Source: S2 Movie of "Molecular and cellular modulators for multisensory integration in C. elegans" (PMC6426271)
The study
The authors place C. elegans on a small lawn of bacterial food, put a drop of odorant beside it, and test which neurons and signalling molecules affect whether the animals stay on the food or not when an attractive and a repulsive cue are present together.

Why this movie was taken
Most of the work uses the odorant 2-nonanone; this movie shows the same assay with another odorant, undiluted (100%) benzaldehyde, which earlier work found repulsive at this strength although attractive when dilute. Animals are wild-type young adult hermaphrodites, normally 15-25 per assay, left for 1 h on a round E. coli OP50 lawn about 1 cm across on an agar plate. A 1 µl drop is then placed 1-3 mm from the lawn edge; here it is the labelled drop below the lawn. Single greyscale view, no fluorescent markers. A clock in minutes is printed, from 0 to 21 min in the usable frames; no scale bar, but the lawn diameter gives scale.

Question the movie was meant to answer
How do wild-type worms on a food lawn distribute themselves over time when benzaldehyde is placed beside it?

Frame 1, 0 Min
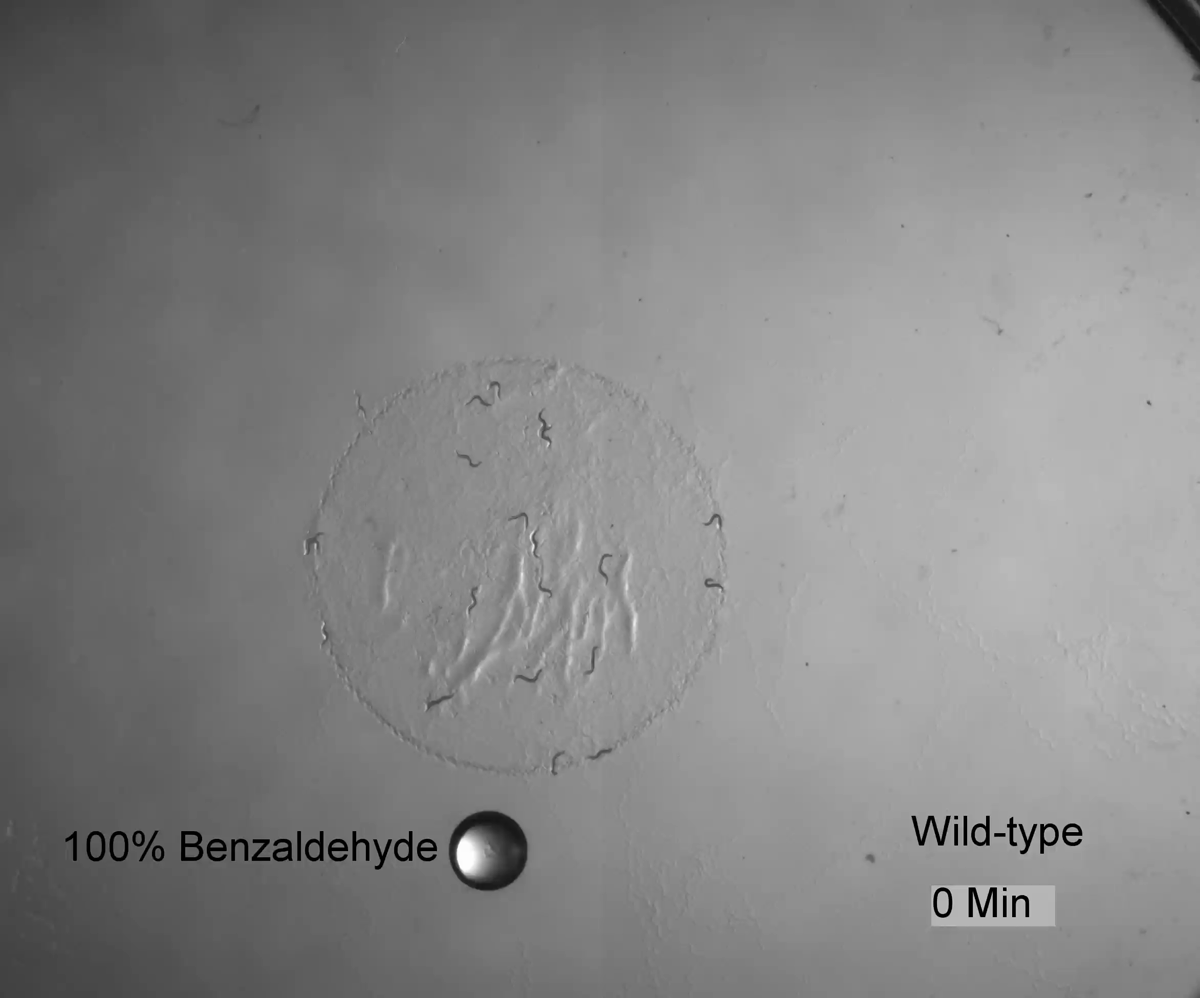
Each worm here is weighing two opposing cues: the bacteria it feeds on and a volatile chemical spreading from the drop. Food normally holds *C. elegans* in place, because chemosensory and mechanosensory neurons detect the bacteria, and serotonin and dopamine signalling slow locomotion and favour local feeding and turning back at the lawn edge. In other work, dilute benzaldehyde attracts worms mainly through the AWC olfactory neurons, whereas avoidance of the undiluted odorant needs the nociceptor ASH (PMC7877458); whether AWB, a sensor of other volatile repellents, contributes at this strength is less certain. Interneurons and neuromodulators must settle the conflict into one motor decision, stay or leave, and the assay probes that decision.

At 0 min food retention still dominates. Nearly all of the roughly 20 visible adults are on the lawn, some scattered across its interior and several along its rim, where the bacteria are typically thicker; one lies just outside the edge on the side away from the drop. Two animals sit at the rim nearest the benzaldehyde, only about 2–3 mm from it, so that side has not been vacated. This fits vapour that has had little time to build up or be acted on, though one frame cannot show movement. It serves as the baseline: if repulsion wins, the near side should empty first, then the lawn.

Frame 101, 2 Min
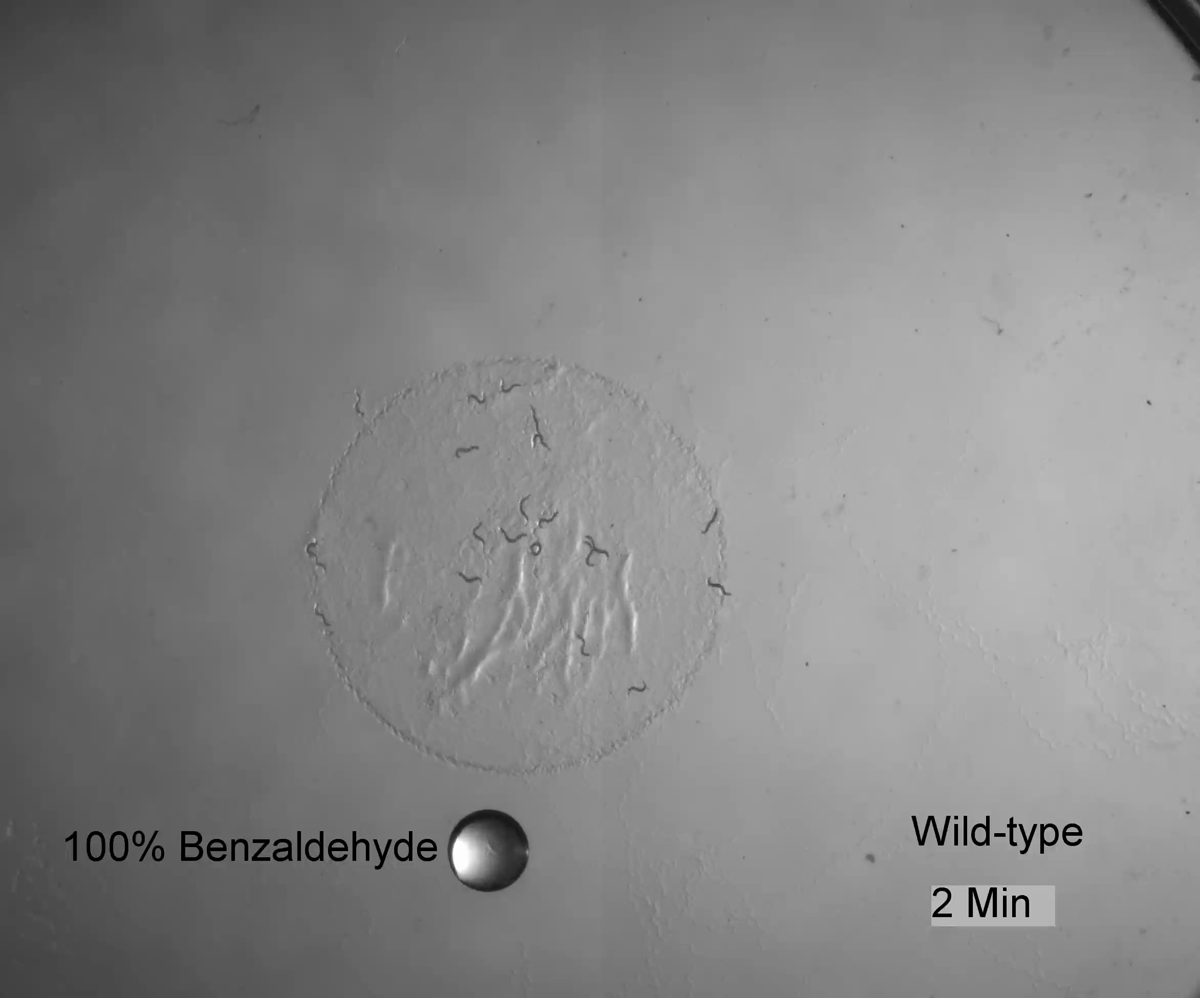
The worms nearest the drop are now retreating from the benzaldehyde without giving up the food, so repulsion is reshaping where they sit on the lawn before it drives anyone off. The two animals at the near rim first crept along it. One strayed just outside, but both then turned inward and are now inside the lawn, farther from the drop. The animals in the near interior moved a few millimetres toward the middle, mostly after the first minute, and joined a loose group there. Only one worm remains in the near quarter.

This shared direction argues against ordinary roaming. Probably vapour reaching ASH, perhaps with other repellent sensors such as AWB, promotes reversals and turns when a worm heads up the gradient, while runs away from it last longer; the delay may reflect vapour build-up, sensory integration or both. Worms on the side rims and far half have mostly held their positions, so there the odour may be weaker, or food signals still prevail.

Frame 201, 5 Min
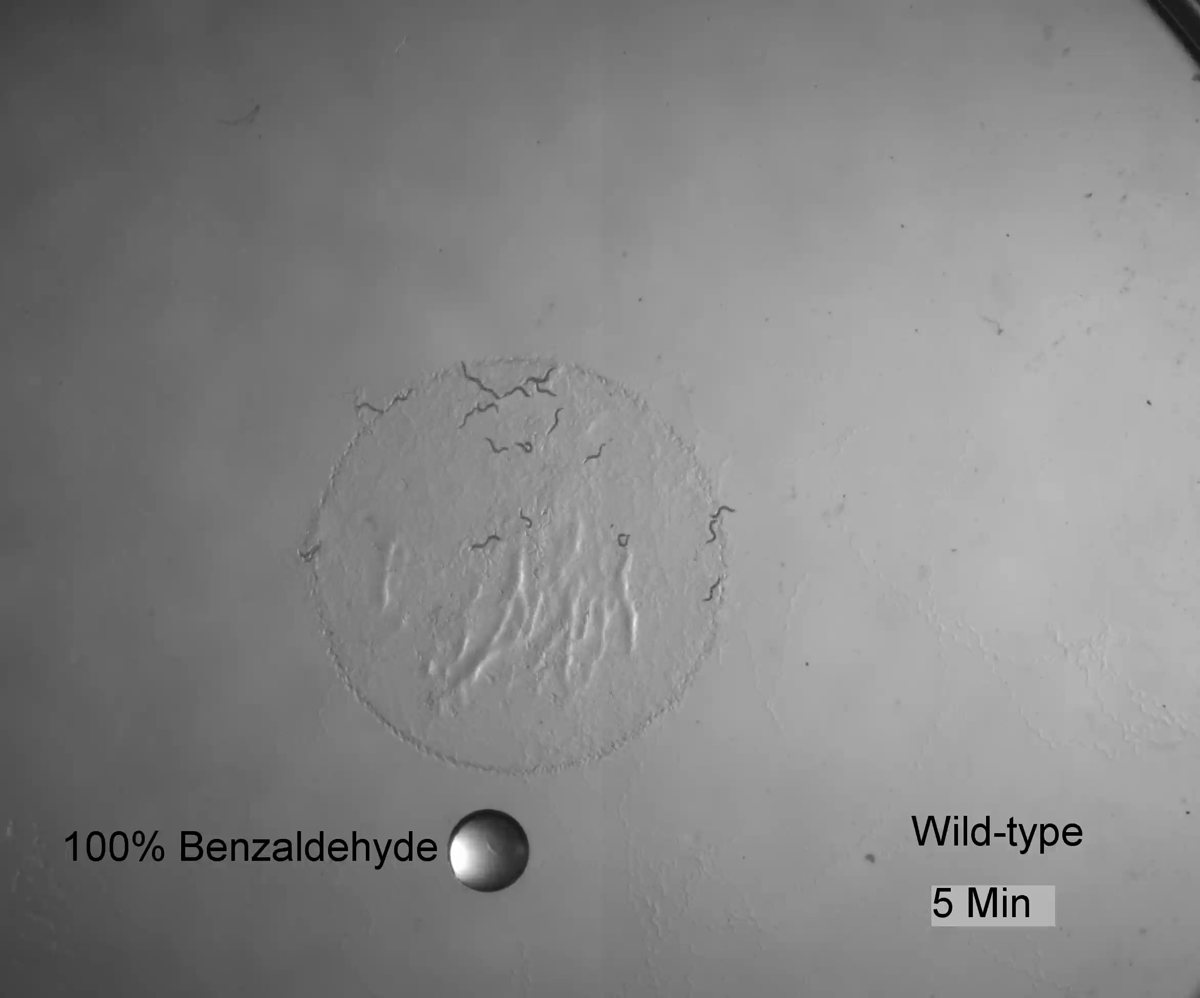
The benzaldehyde is now pushing worms as far away as they can get without losing the food, so avoidance and food retention are both shaping their positions. The last animal in the near quarter has left, apparently joining those on the side rim, and the near half is empty except for one worm on that rim. The central group has thinned to about three, while roughly ten worms now crowd the part of the lawn farthest from the drop, several at its rim. This crowding built up steadily over the interval.

None has struck out across bare agar: worms reaching the far edge stay along it, one on the side rim only pokes partly outside, and the animal that lay just beyond the far flank at the start has stayed within 1 mm of the rim and now touches it. Probably the drop in food signals at the border still triggers turning back, while a spreading vapour gradient biases runs outward. Worms also favour thick bacterial borders, but that alone would not spare the near rim. The far-half animals that mostly held position earlier are now shifting too, consistent with odour reaching them later.

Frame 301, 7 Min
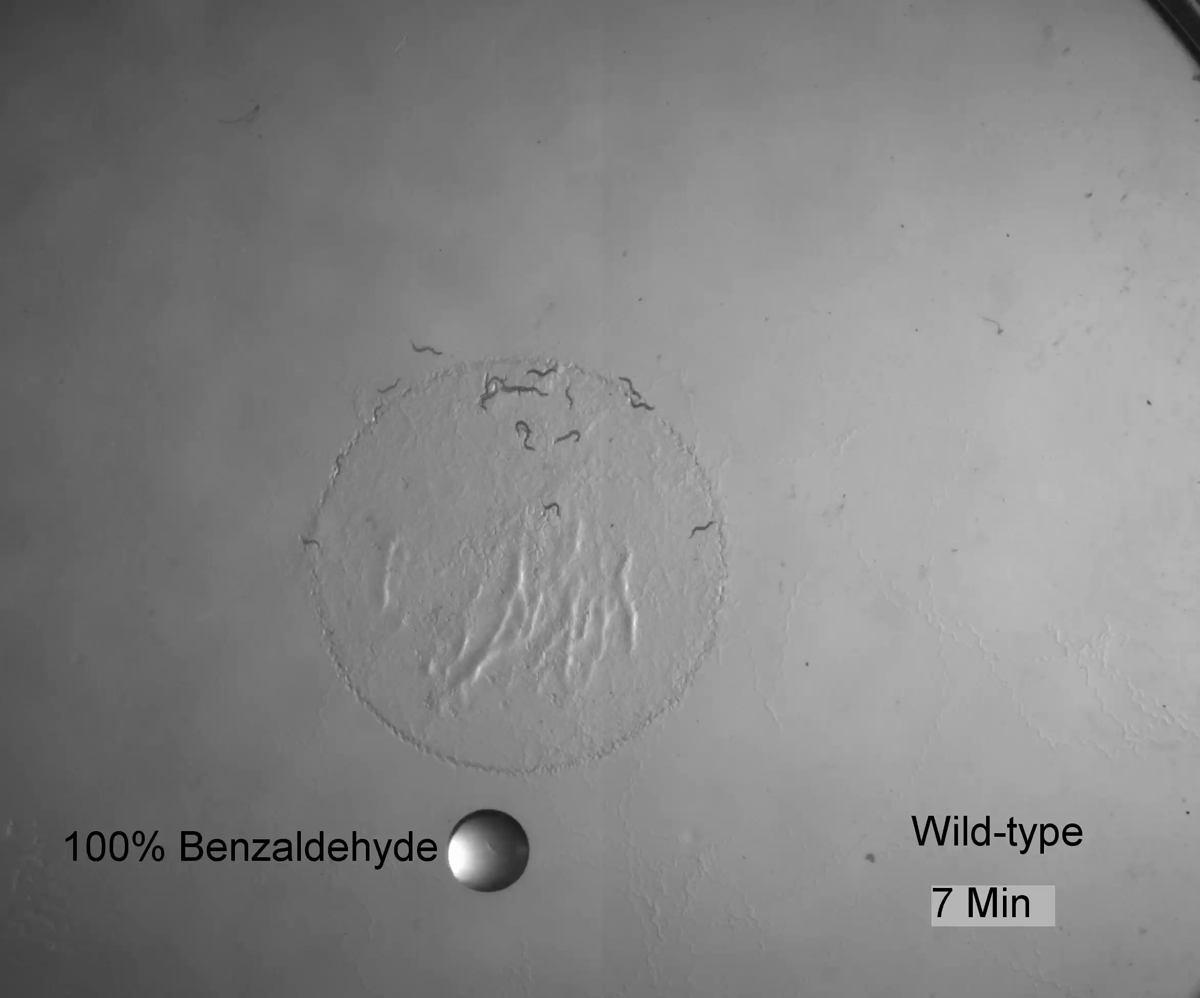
The standoff at the far edge is beginning to leak: food still holds nearly every worm, but one is now wholly on bare agar, under a body length (about 1 mm) beyond the rim on the side away from the drop. It came off the crowded far rim only in the last 15 s or so and is moving along the border as well as outward. It is not the animal that has sat just outside the far flank since the start. That worm wandered out to about 1.4 mm around 7 min, then turned back and now lies within half a millimetre of the rim. Its long stay began before the odour had moved anyone, so it shows that bacterial cues can restrain an animal already past the border, and that brief excursions occur without strong repulsion.

The near half is still essentially empty, and worms on one side rim have crept along it to the far quadrant, keeping their food while gaining distance from the benzaldehyde. The far cluster stays crowded yet mobile: a few worms were strung out toward the centre, then the interior thinned again. They probably make repeated runs, turning back both where food signals drop and where repellent vapour rises. One worm remains near the centre, so thresholds or odour exposure may differ among individuals.

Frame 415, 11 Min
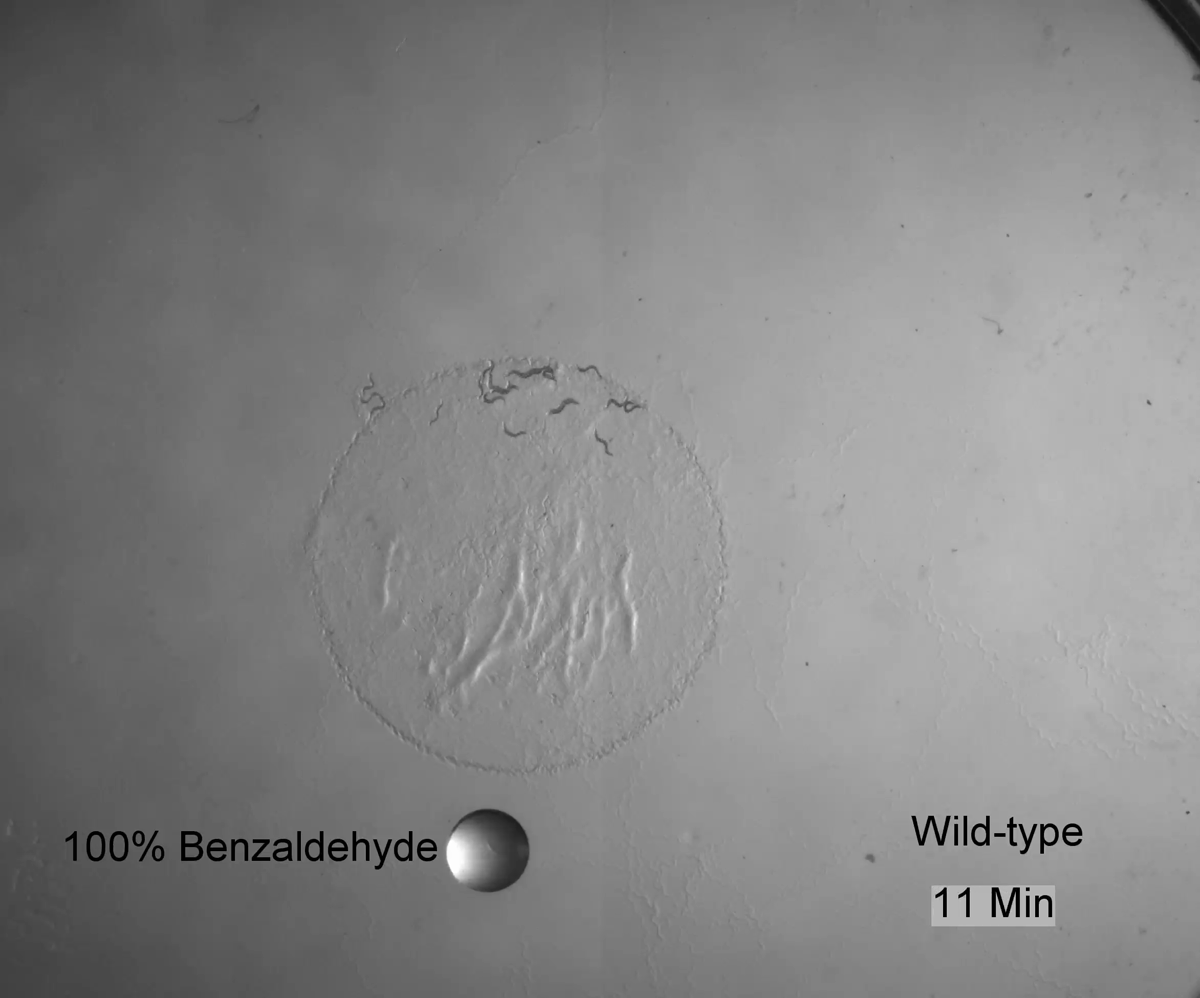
The two cues have now produced two outcomes: one worm has abandoned the food, while nearly all the others have packed into the lawn's farthest quarter. The leaver, the animal that had just come off the far rim at 7 min, first slanted outward past one flank to about 2 mm from the lawn, turned sharply, and then ran across and away from the benzaldehyde. It gained about 3.5 mm in roughly 40 s and passed out of view soon after 9 min, having covered about 12 mm in under a minute and a half, or 0.15 mm/s. Its track on the agar after the turn is long and fairly direct. Such a sustained run fits repulsion better than a brief exploratory excursion, probably with reversals suppressed while odour falls and the slowing effect of food lifted. The worm that had hovered outside the flank did not follow; it probably stayed at that border.

The remaining side-rim worms and the one near the centre have joined the far group, so that central animal was probably responding late rather than insensitive. The group keeps shuffling but does not spread back toward the drop. A few worms straddle or lie just outside the rim without running off, suggesting food still holds most animals even as the tolerated area shrinks.

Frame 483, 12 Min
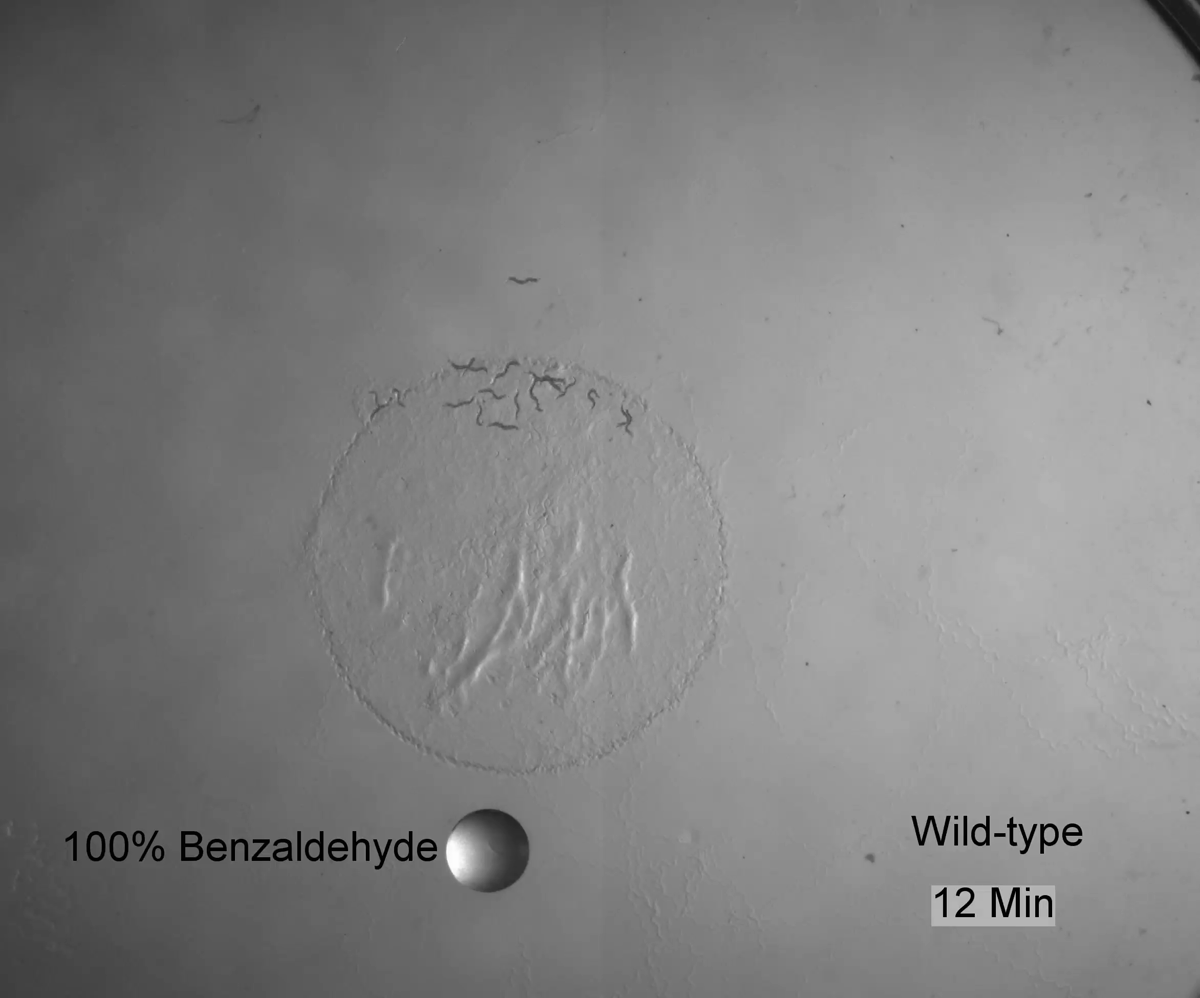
A second worm has now probably committed to leaving, so the balance between food and repellent is tipping one animal at a time, not for the whole group at once. Late in the interval an animal from a small group on one flank of the far strip crossed the border away from the benzaldehyde without lingering there, and within about 15 s was on bare agar 2 mm beyond it. That is roughly 0.15 mm/s, a normal cruising speed off food and consistent with the bacterial slowing signal being lifted. Its body now lies almost parallel to the rim, so it may be turning, and a return is still possible.

Crossing the border does not by itself mean leaving: the worms partly outside the rim at 11 min are back along it or just inside, and others that straddled the farthest rim a minute later also drew back. The rest keep moving within the far strip, and none ventures back toward the middle. Probably each animal repeatedly tests the edge, and departs when rising odour input outweighs the turn-back response to losing food.

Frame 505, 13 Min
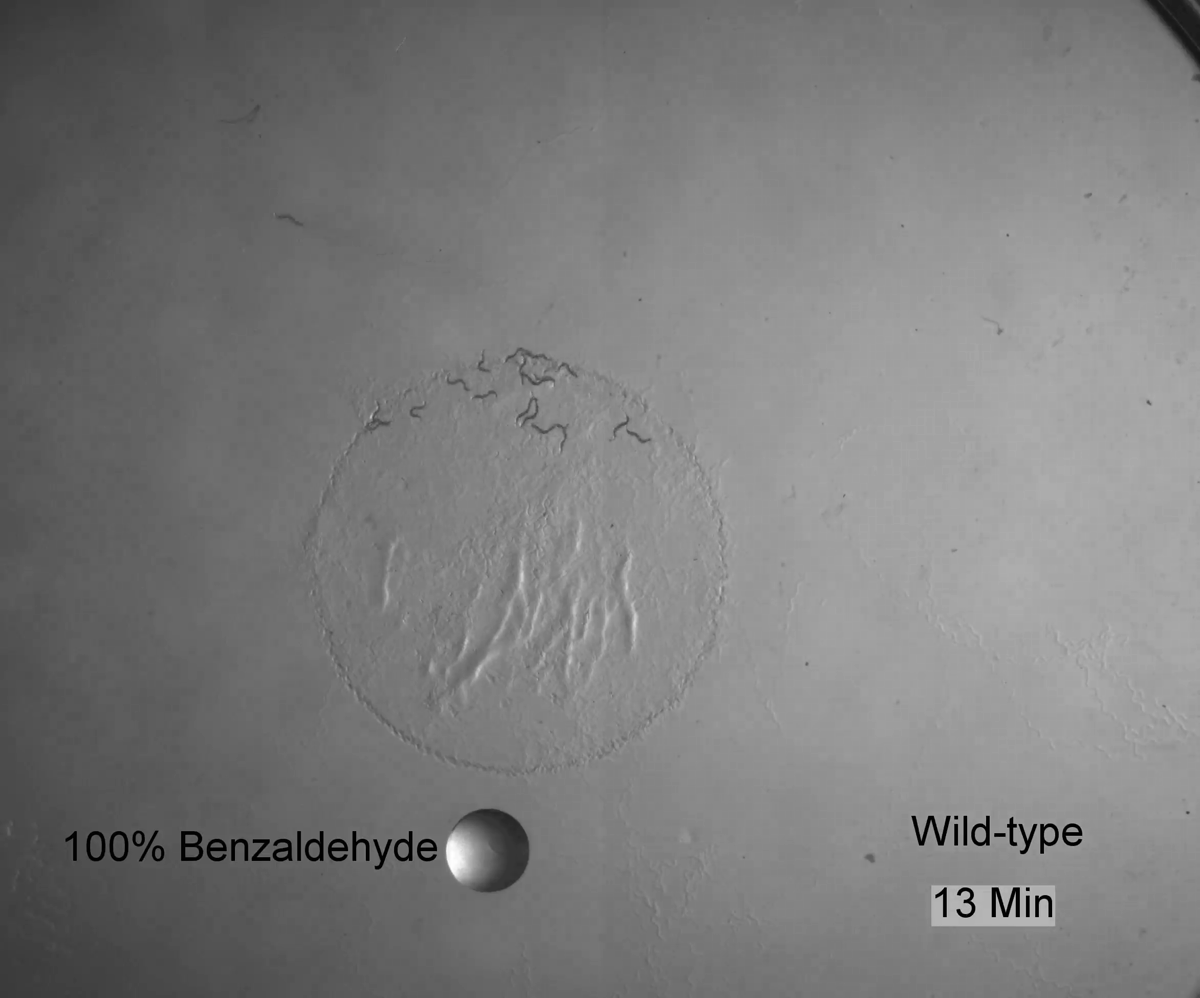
The second worm has now left the food decisively, changing from hesitation to a fast run. On the bare agar it first went one way, backed up or turned for about half a body length, then ran steadily for 5–6 mm, ending about 5 mm from the lawn. This resolves the possible return raised at 12 min. Its speed was probably about 0.2 mm/s, typical of cruising off food. The path slants sideways, adding only about 2 mm to its distance from the drop. The animal is therefore not steering straight down the odour gradient; probably falling odour suppresses the reversal circuit, prolonging whichever heading takes it roughly away.

The other seventeen or so remain in the far strip. Several gather in a knot at the rim, where at least one pokes outside without leaving, while a few drift slightly inward but not into the middle. Food still outweighs benzaldehyde for them, so the threshold for leaving probably differs between worms or from moment to moment.

